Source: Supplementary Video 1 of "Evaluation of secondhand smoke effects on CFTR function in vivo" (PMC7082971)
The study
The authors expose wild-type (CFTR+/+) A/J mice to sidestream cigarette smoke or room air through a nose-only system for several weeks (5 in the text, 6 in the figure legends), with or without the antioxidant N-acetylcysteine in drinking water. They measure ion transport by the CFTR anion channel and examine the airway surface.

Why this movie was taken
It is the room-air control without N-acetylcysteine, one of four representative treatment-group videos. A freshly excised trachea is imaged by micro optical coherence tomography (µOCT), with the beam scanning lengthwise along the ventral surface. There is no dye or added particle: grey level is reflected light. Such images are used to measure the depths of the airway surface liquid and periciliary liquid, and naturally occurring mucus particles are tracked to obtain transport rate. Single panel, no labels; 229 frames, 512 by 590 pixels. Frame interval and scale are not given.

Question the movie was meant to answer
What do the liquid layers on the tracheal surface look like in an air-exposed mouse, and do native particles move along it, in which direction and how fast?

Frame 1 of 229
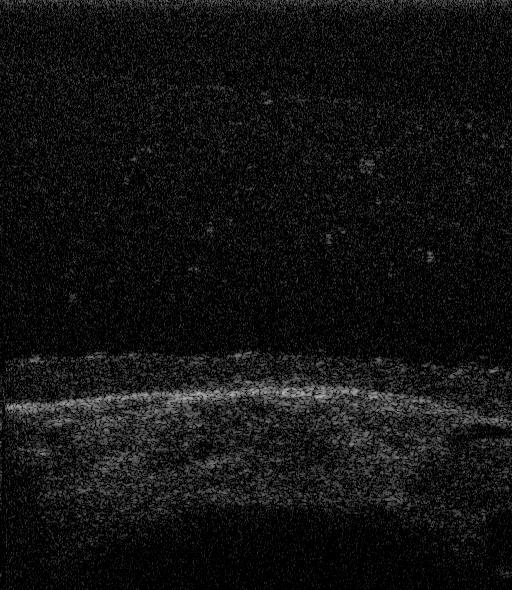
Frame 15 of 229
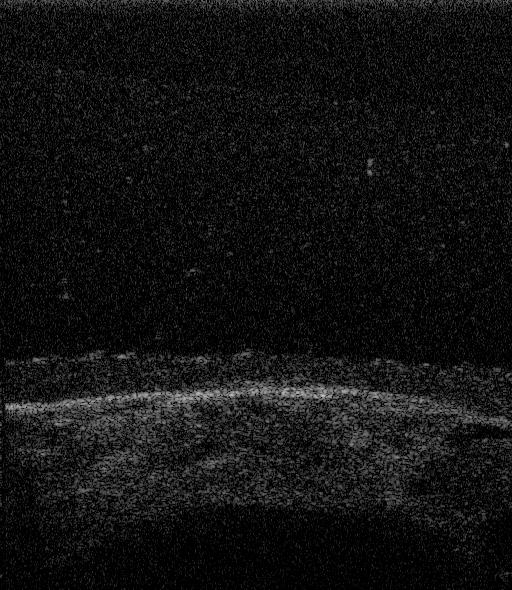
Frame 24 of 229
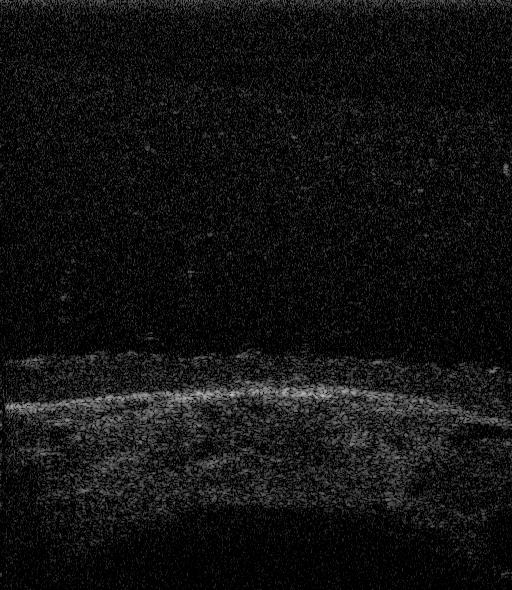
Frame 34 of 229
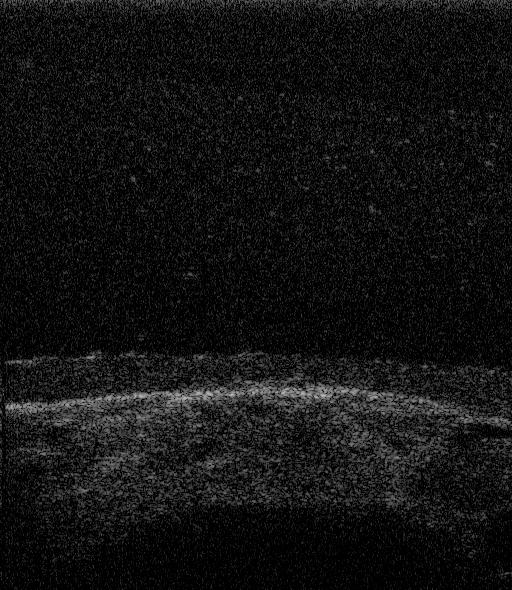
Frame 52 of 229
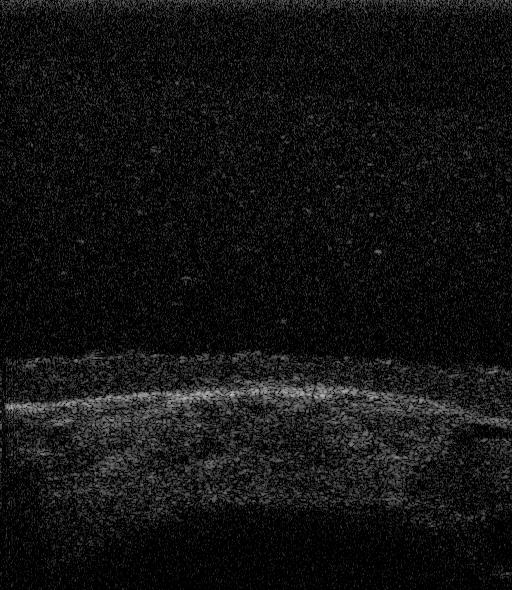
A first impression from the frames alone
Flow profile resembles ciliary drive at the bottom and a nearly immobile film at the top. The frames show flow toward the nearer end that is fastest beside the cilia. Flow is near zero two to three epithelial thicknesses up, in a pool about six or more thicknesses deep. Above that there is slower return flow, while reflectors on the upper line later barely move. For a shallow closed channel driven at its floor, standard fluid mechanics puts zero velocity at one third of the depth under a rigid lid, with peak return about one third of the floor speed. Under a freely sliding surface, zero velocity lies at about 0.42 of the depth, and return flow is fastest at the surface, at half the floor speed. The reversal height fits either case. Return slower than half the lowest flecks, and slowing again at the upper line, favours a lid. I infer a mucus or surfactant film stiff enough to act as that lid. A tracer rate averaged over height would then partly cancel and underestimate ciliary drive.

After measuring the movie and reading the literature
Sluggish liquid surface over a cilia-driven loop, partly
In one movie of one mouse trachea, liquid beside the cilia flows one way and returns the other way higher up; the top surface barely moves over the left part of the view but moves faster on the right, and shifts to and fro mid-movie, so it is not a uniform rigid lid.

The decisive tests are missing: no cilia arrest, no closed chamber, no added or removed surfactant. The cause below is inference from one movie of one trachea.

What is seen. Liquid beside the cilia runs left, stops at about 0.35-0.47 of the depth and runs right above, in 6 of 6 overlapping windows. Tissue and the upper line hold still, and null and injected-drift controls passed. Leftward and rightward flux nearly cancel in 5 of 6 windows, as a pool closed at its ends would require, though a small imbalance is outside error in 3.

The still surface holds only on the left. There it creeps at about 0.1 px/frame while liquid below returns at about 0.36. A rigid-lid curve beats a free-surface curve in 2 of 6 windows and loses in 4. Even on the left the preference disappears in frames 94-161 if points near the line are left out; it is firm only in frames 162-229. Line particles agree: 11 detections on the left and centre at 0.0-0.28, 3 on the right at 0.4-0.64, some counted twice. Speed does fall close to the line in all six windows, so the right surface may be retarded too, but that band overlaps the static line.

The reader missed one disturbance. In frames 49-78 the left surface slides left at up to 1 px/frame; heights above about 0.4 then surge right and settle by about frame 113. A fixed lid would not do this. A surface-tension gradient or moving air could; the movie cannot separate them.

Best reading. Cilia probably drive a closed loop under an interface with uneven stress. A surface-active film is the simplest cause (about 40%), with outside forcing (30%) and three-dimensional flow (20%) close behind. A uniform rigid lid is unlikely (5%). Mucus and surfactant cannot be distinguished.

Repeats. The full pattern appears in 0 of 3 sister movies; 1 of 3 has a slow surface without a return loop, and in 2 of 3 the surface keeps up or is fastest. No treatment effect follows.

Known work. Surfactant immobilisation of interfaces is established (PMC9934013); what remains is a possible case over living cilia. The source text passages and Figs 8 and 9 give one rate per animal, without height or direction.

Practical point. In this pool a particle's speed and sign depend on height, so averaging over height would largely cancel. Whether the authors did so is unknown.

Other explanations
1. Outside surface forcing (air draught, evaporation, thermal Marangoni). FOR: the single event starts in the top layer and then surges at heights of 0.4 and above with still tissue; far-right layers (1-2 px/frame) outrun the lowest measured flow. AGAINST: does not by itself give a near-zero left surface for 130 frames. About 30% as main cause of the slow left surface; more likely as cause of the event. Not testable here.
2. Three-dimensional flow or a surface stagnation point at left. FOR: surface speed diverges along x; vortex-like arcs in the mean image; vertical components 0.1-0.2 px/frame; flux interval excludes zero in 3 of 6 windows. AGAINST: flux nearly balances in 5 of 6. About 20%.
3. Uniform rigid lid, as the reader proposed. FOR: 2 of 6 windows. AGAINST: 4 of 6 windows, the to-and-fro event, 0 of 3 sister movies with the pattern. About 5%.
4. Line noise or static speckle. FOR: band at 0.98 overlaps the line. AGAINST: separately tracked particles creep at 0.09-0.10 px/frame; controls pass. About 5%.

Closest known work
PMC9934013 (opened by keyword) is nearest for mechanism: trace surfactant immobilises an air-water interface; measured slip 6-10% of clean value. Differs: pressure-driven engineered channel. Left as new: a similar partly retarded interface over cilia-driven liquid in one excised trachea, film itself unproven.
PMC3553101 (opened by keyword): µOCT of airway layers and transport; single speeds, no vertical profile in passages read.
PMC5678121 (opened by keyword): OCT velocimetry of cilia-driven flow, frog embryo and mouse trachea; no return flow or film in passages read.
PMC4975472 (opened by keyword): mucus-flow model with free interface; omits Gibbs-Marangoni effects.
PMC12779159 (opened by keyword): simulated swirls in the tissue plane, not a vertical loop.
PMC11444503 (opened): no match for recirculation terms.
PMC13229090 (not opened): cilia pumping in ducts.
Ten searches do not prove absence in print; older OCT cilia-flow papers recalled were not retrievable.

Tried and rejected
Fixed-row velocimetry mixed zero-lag residue with motion; replaced by height-straightened bands. First floor trace jumped to the basement line at x288-368; refitted. First surface fit in the NAC movies locked onto tissue; refitted. Whole-movie averaging rejected because frames 49-92 are unsteady. Refit by half-epoch and without the top points weakened the left-lid result and is reported. My earlier reading that the right surface moves freely was narrowed, because speed also drops near the line there. An elastic, recoiling film was dropped: one event cannot show it. No conversion to µm/s: scale and frame interval not given.

